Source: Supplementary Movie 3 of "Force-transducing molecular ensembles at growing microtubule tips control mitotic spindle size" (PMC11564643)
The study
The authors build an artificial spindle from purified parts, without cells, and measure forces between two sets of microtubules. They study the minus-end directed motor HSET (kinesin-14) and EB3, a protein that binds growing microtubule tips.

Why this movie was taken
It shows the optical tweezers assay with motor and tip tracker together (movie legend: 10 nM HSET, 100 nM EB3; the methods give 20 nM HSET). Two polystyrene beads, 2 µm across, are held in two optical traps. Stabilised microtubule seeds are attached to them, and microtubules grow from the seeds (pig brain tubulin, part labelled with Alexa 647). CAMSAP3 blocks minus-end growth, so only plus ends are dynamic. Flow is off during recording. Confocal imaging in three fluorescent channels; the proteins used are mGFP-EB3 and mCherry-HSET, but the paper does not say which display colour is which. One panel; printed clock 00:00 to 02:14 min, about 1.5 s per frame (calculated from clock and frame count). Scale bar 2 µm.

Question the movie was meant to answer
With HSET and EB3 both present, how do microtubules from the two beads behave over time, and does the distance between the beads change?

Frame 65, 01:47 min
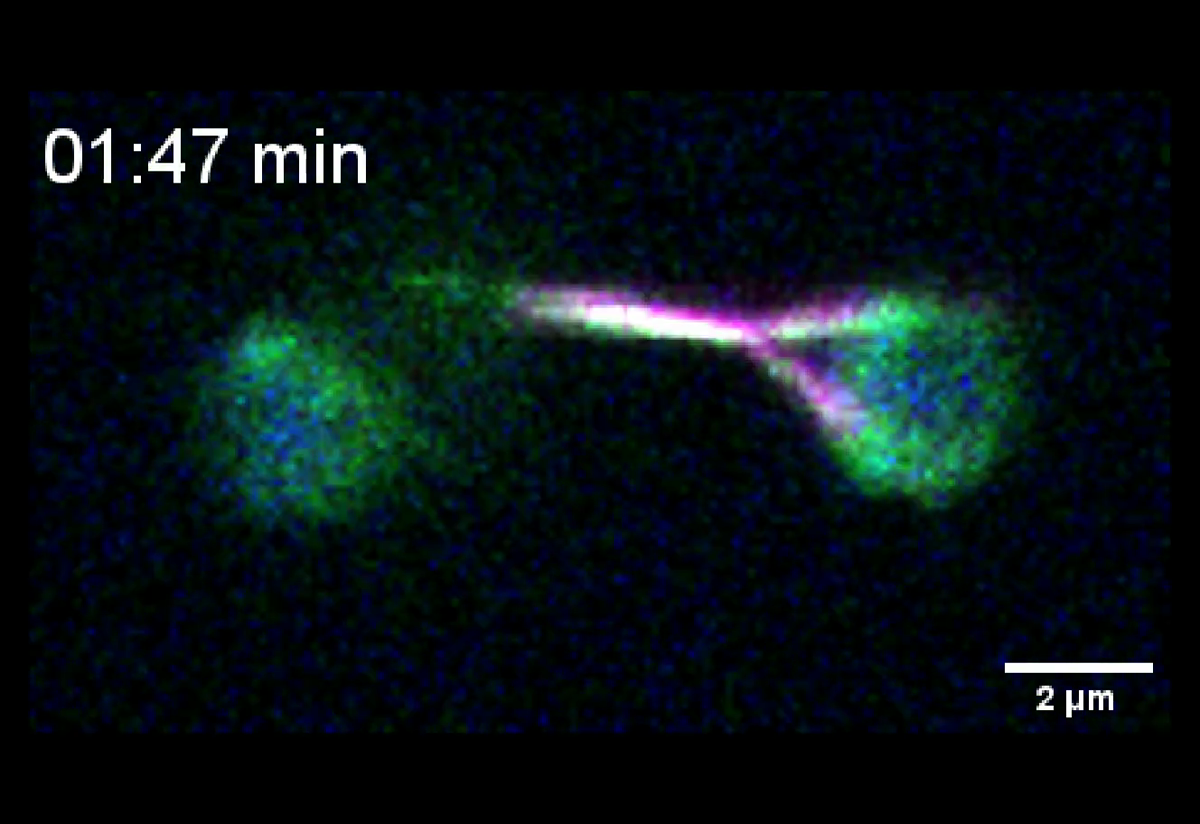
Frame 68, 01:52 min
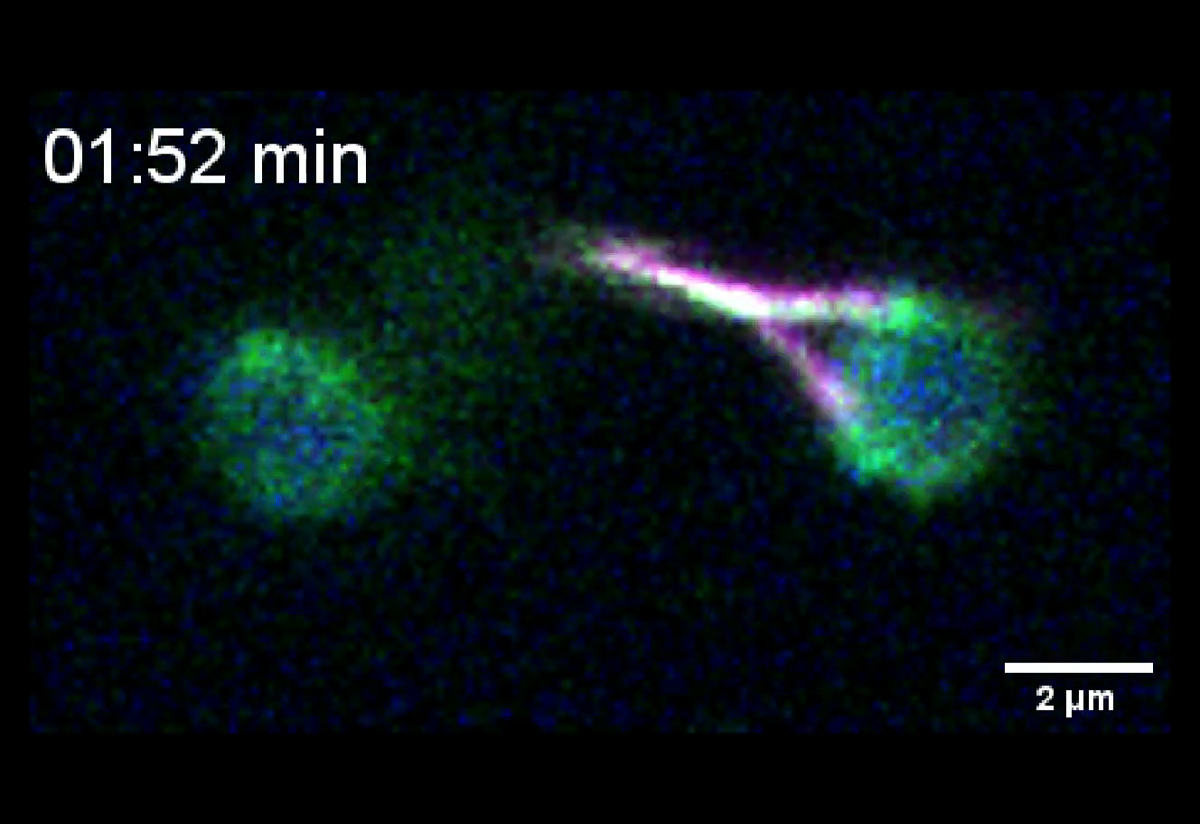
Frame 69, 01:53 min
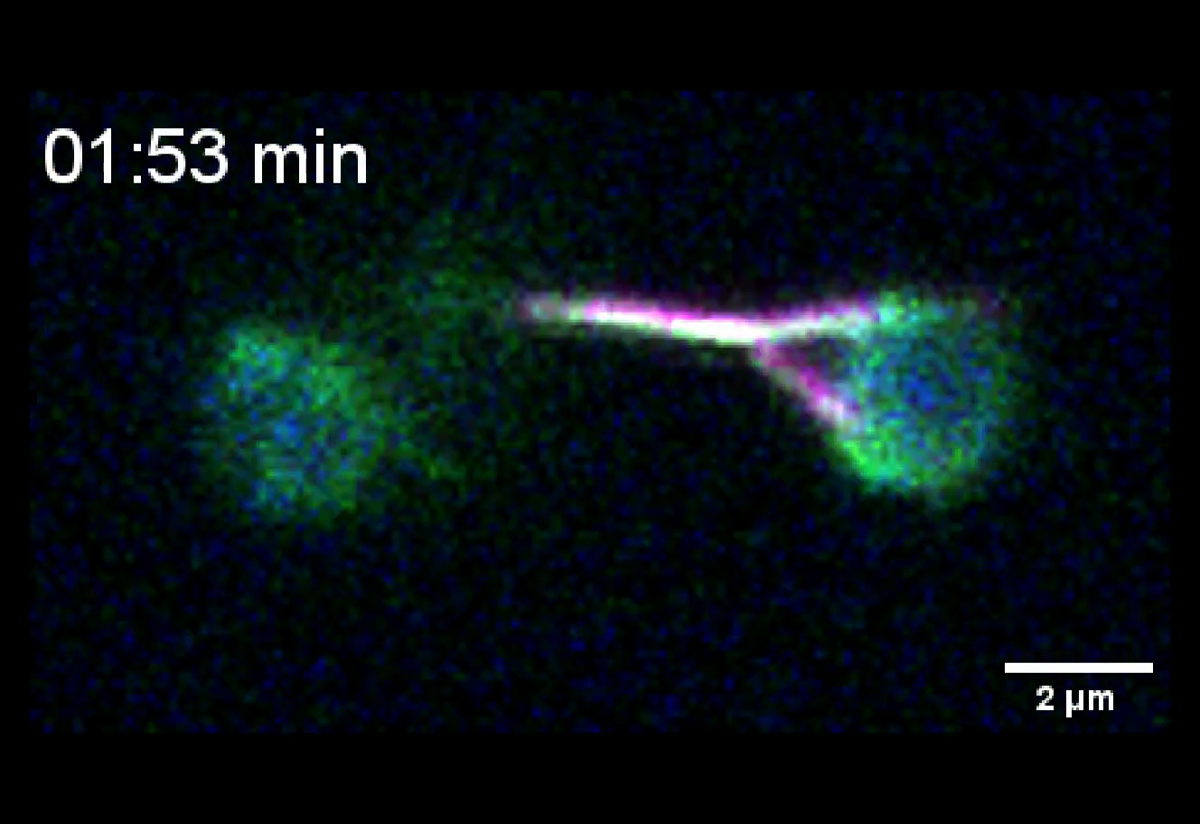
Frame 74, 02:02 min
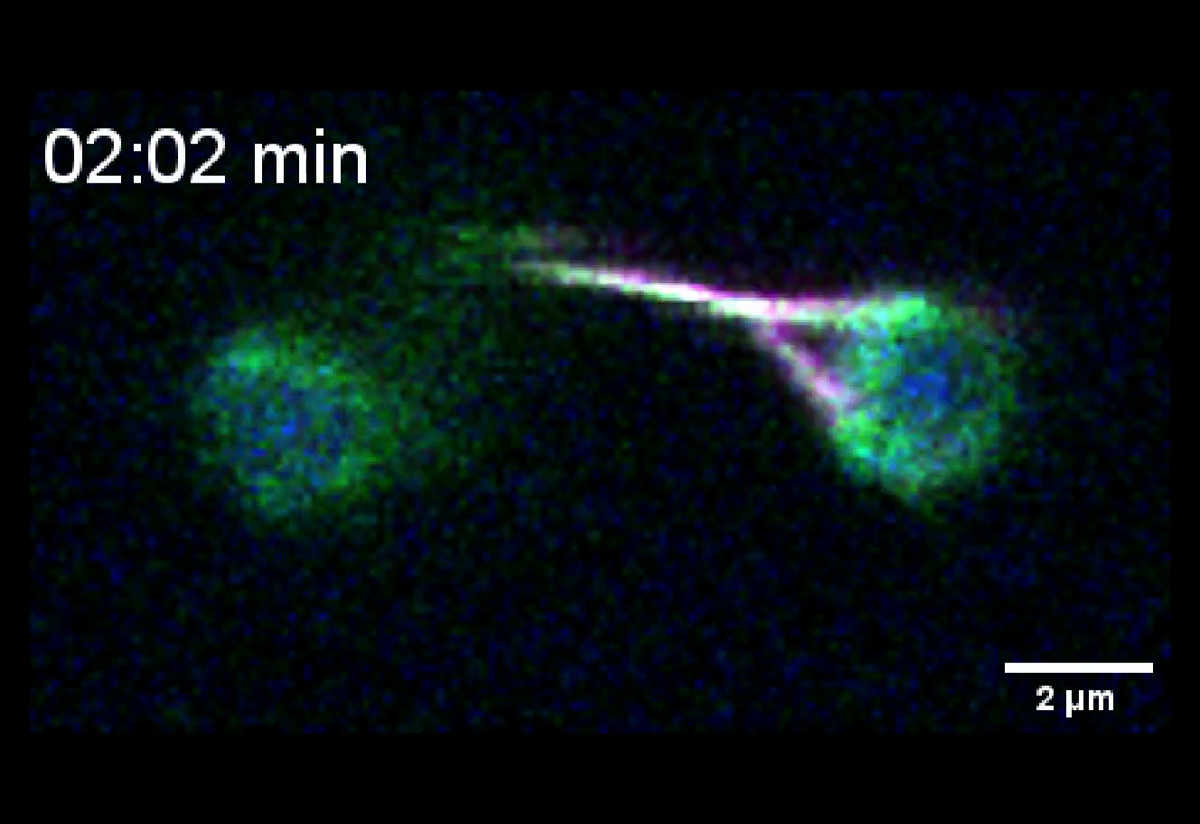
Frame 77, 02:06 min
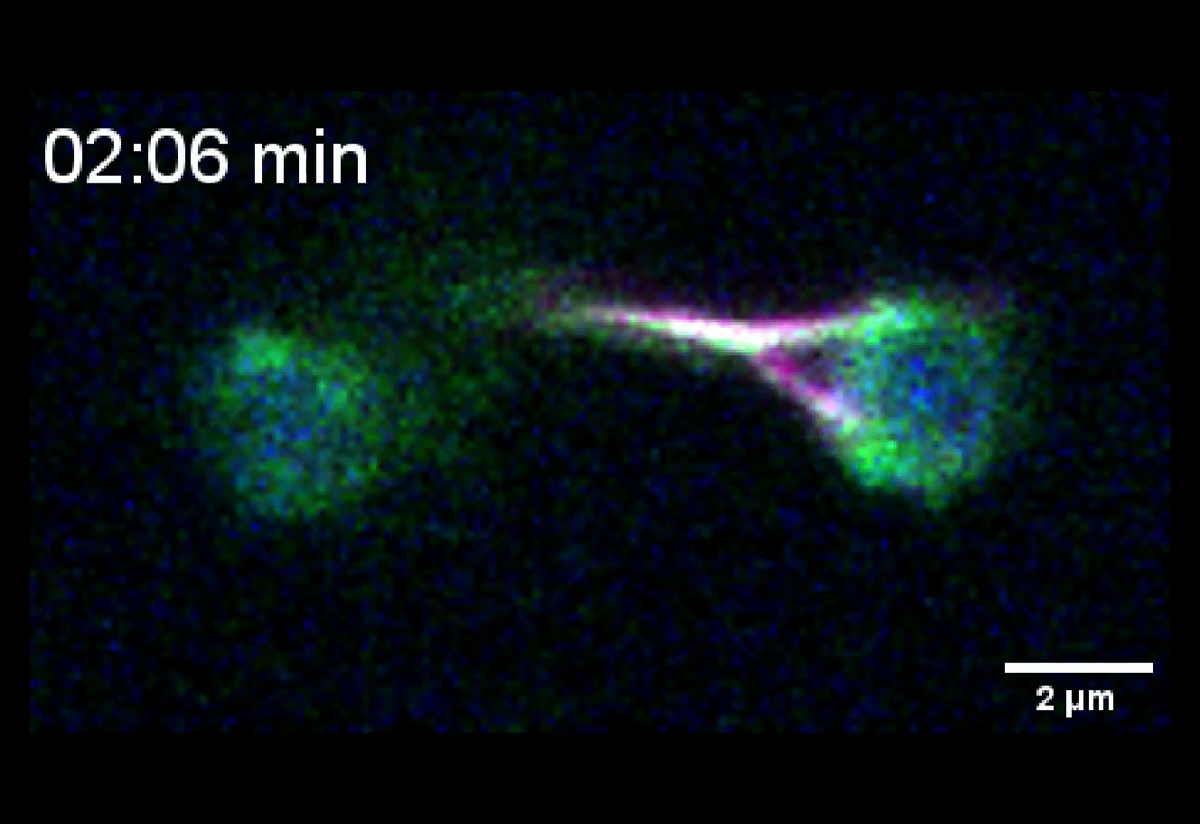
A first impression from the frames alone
Neither bead tumbles after the apparent rupture. Seen: the left bead's bright patch turns by about 70° around 01:47, then keeps nearly the same place until 02:14. The right bead's roots and surface patches also stay nearly fixed. Established: a free 2 µm sphere in watery buffer has a rotational diffusion coefficient of roughly 0.16 rad²/s, which gives about 40° rms per axis in 1.6 s and far more in 27 s. Inference: the 70° jump alone need not be elastic recoil, because diffusion could nearly produce it. The later immobility is the surprising part. It suggests a surviving out-of-focus link, drag from attached filaments, or an orienting torque from the trap. This weakens both the clean-break reading and the use of the turn as proof of stored load.

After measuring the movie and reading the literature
Two trapped beads stop turning after bridge breaks
When the microtubule bridge between two laser-trapped beads let go in one movie, the left bead turned by about 70 degrees within one frame and then both beads wobbled by only about 4 degrees for the rest of the movie, far less than freely turning beads would, but what holds them is not known.

In this assay two beads stand in for spindle poles, and the distance between them is read as force. The first reader noticed that after the bridge appears to break, neither bead tumbles. That is confirmed, for one break in one movie. What holds the beads is not established: no bead known to be unlinked could be examined, and my test for a surviving link failed its control.

I tracked the green surface pattern of each bead and removed six duplicated frames. Between frames 64 and 65 the left bead turned by about 65-70°. A surface patch, a side filament and an out-of-focus haze turned together, so this is a real rotation. Over the next 27 s both beads (2 of 2) wobbled with an SD of 3.7°, and the wobble did not grow with time. A bare bead should turn about 45° per frame; simulated free walks never stayed this still even with twenty times the drag. Filament drag alone is therefore not enough, and something elastic holds the beads.

The tight bridge did go: bead spacing rose from 8.31 to 8.48 µm, matching the early 8.49, and the right bundle began to swing about 6° per frame instead of 1-2°. Two sources of the hold remain. In the first, each trap gives its bead a preferred angle. The left bead ended within 4° of its frame-1 angle, as this predicts. But that is a single frame, it was already 16-23° away in frames 2-3, the right bead did not return, and both beads turned more in frames 1-3 than later. In the second, a slack filament out of focus still joins the beads. Haze from the left bead reaches the right bundle, and fluctuations match the earlier slack bridge. Haze and bundle do not move together, but neither do the two filaments when they are visibly linked, so this says nothing either way. I put these at about 45% and 40%.

Movie 1 beads also hold their angle over 17 images but may be linked; Movie 10 could not be tracked.

The paper does not mention bead rotation; the figures of this assay show force and distance only. Orientation trapping is known for birefringent spheres, and earlier microtubule work treats two-bead anchors as hinges. This is a modest case of known physics, useful as a caution that some load may turn the beads. The deciding test is a single trapped bead with filaments, at two laser powers.

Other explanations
1. A slack, out-of-focus link survives (about 40%). For: haze from the left bead reaches the right bundle tip; right-side fluctuations after the break (bundle 6.3°, bead 6.1° rms per frame) resemble the slack arched bridge (5.9°, 5.1°); the right bead settles at a new angle. Against: bead spacing is back at baseline. The lack of co-movement of haze and bundle (r = -0.03) does not count against it: the same test in the arched, visibly linked state also found no clear coupling (frame-to-frame r = 0.15 to 0.28, p = 0.19 to 0.43, n = 24-32). Left-right bead correlation is equally uninformative (-0.11 after, -0.08 while bridged).
2. Drag from filaments alone (under 5%). Three radial 5 µm filaments still give about 10° per frame and 42° over 27 s; drag cannot give a flat lag curve.
3. Diffusion made the 70° jump (about 5%). Chance of ≥65° in 1.67 s: 15% for a bare bead, 1.2% at 3 times the drag, 0.01% at 7 times. Only one jump was seen.
4. Fixed shading or repeated frames (under 2%).
5. Contact with a surface or third object, or residual flow (about 5%). Flow is stated to be off; not seen, not excluded.

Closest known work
Nearest opened: PMC5484680 (passages), microtubules between trapped beads. Two-bead anchors can rotate and act as hinges; anchors in a triangle hardly rotate. Same: rotation depends on how microtubules connect the bead. Differs: no rupture; singly connected beads treated as free hinges.
PMC7612066 (passages opened): isotropic spheres in traps are not rotationally confined, birefringent ones are, with torques of about 500 pN nm. Same: an orienting torque of the order needed. Differs: birefringent particles, no microtubules.
PMC9031658 and PMC5341161 (not opened, listing): Janus particles aligning in a polarised trap, and angular fluctuations of a trapped nanowire.
Left as new: only the measured turn and hold of two microtubule-coated beads after one bridge break. All 10 allowed searches were used; this is not a full literature check.

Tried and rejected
Haze-bundle co-movement as a test for a link: failed its linked control, dropped. In that control the slow levels over frames 4-35 gave r = -0.43 (p = 0.016, red), but this is gone in frames 4-27 (r = 0.31, p = 0.14), so it reflects drift. Left-right angle correlation: not informative. Brightest-blob tracking: jumps to a second patch in frames 66 and 75; replaced by whole-pattern correlation. Synthetic rotation check: zero error by construction. Bundle width as a sign of a free end: about 0.22 µm before and after, no difference. Movie 10 tracking and its distances (scale bar misread): not used. Movie 1 late right-bead outliers of 67-87°: matching errors, since the pattern drifts smoothly.

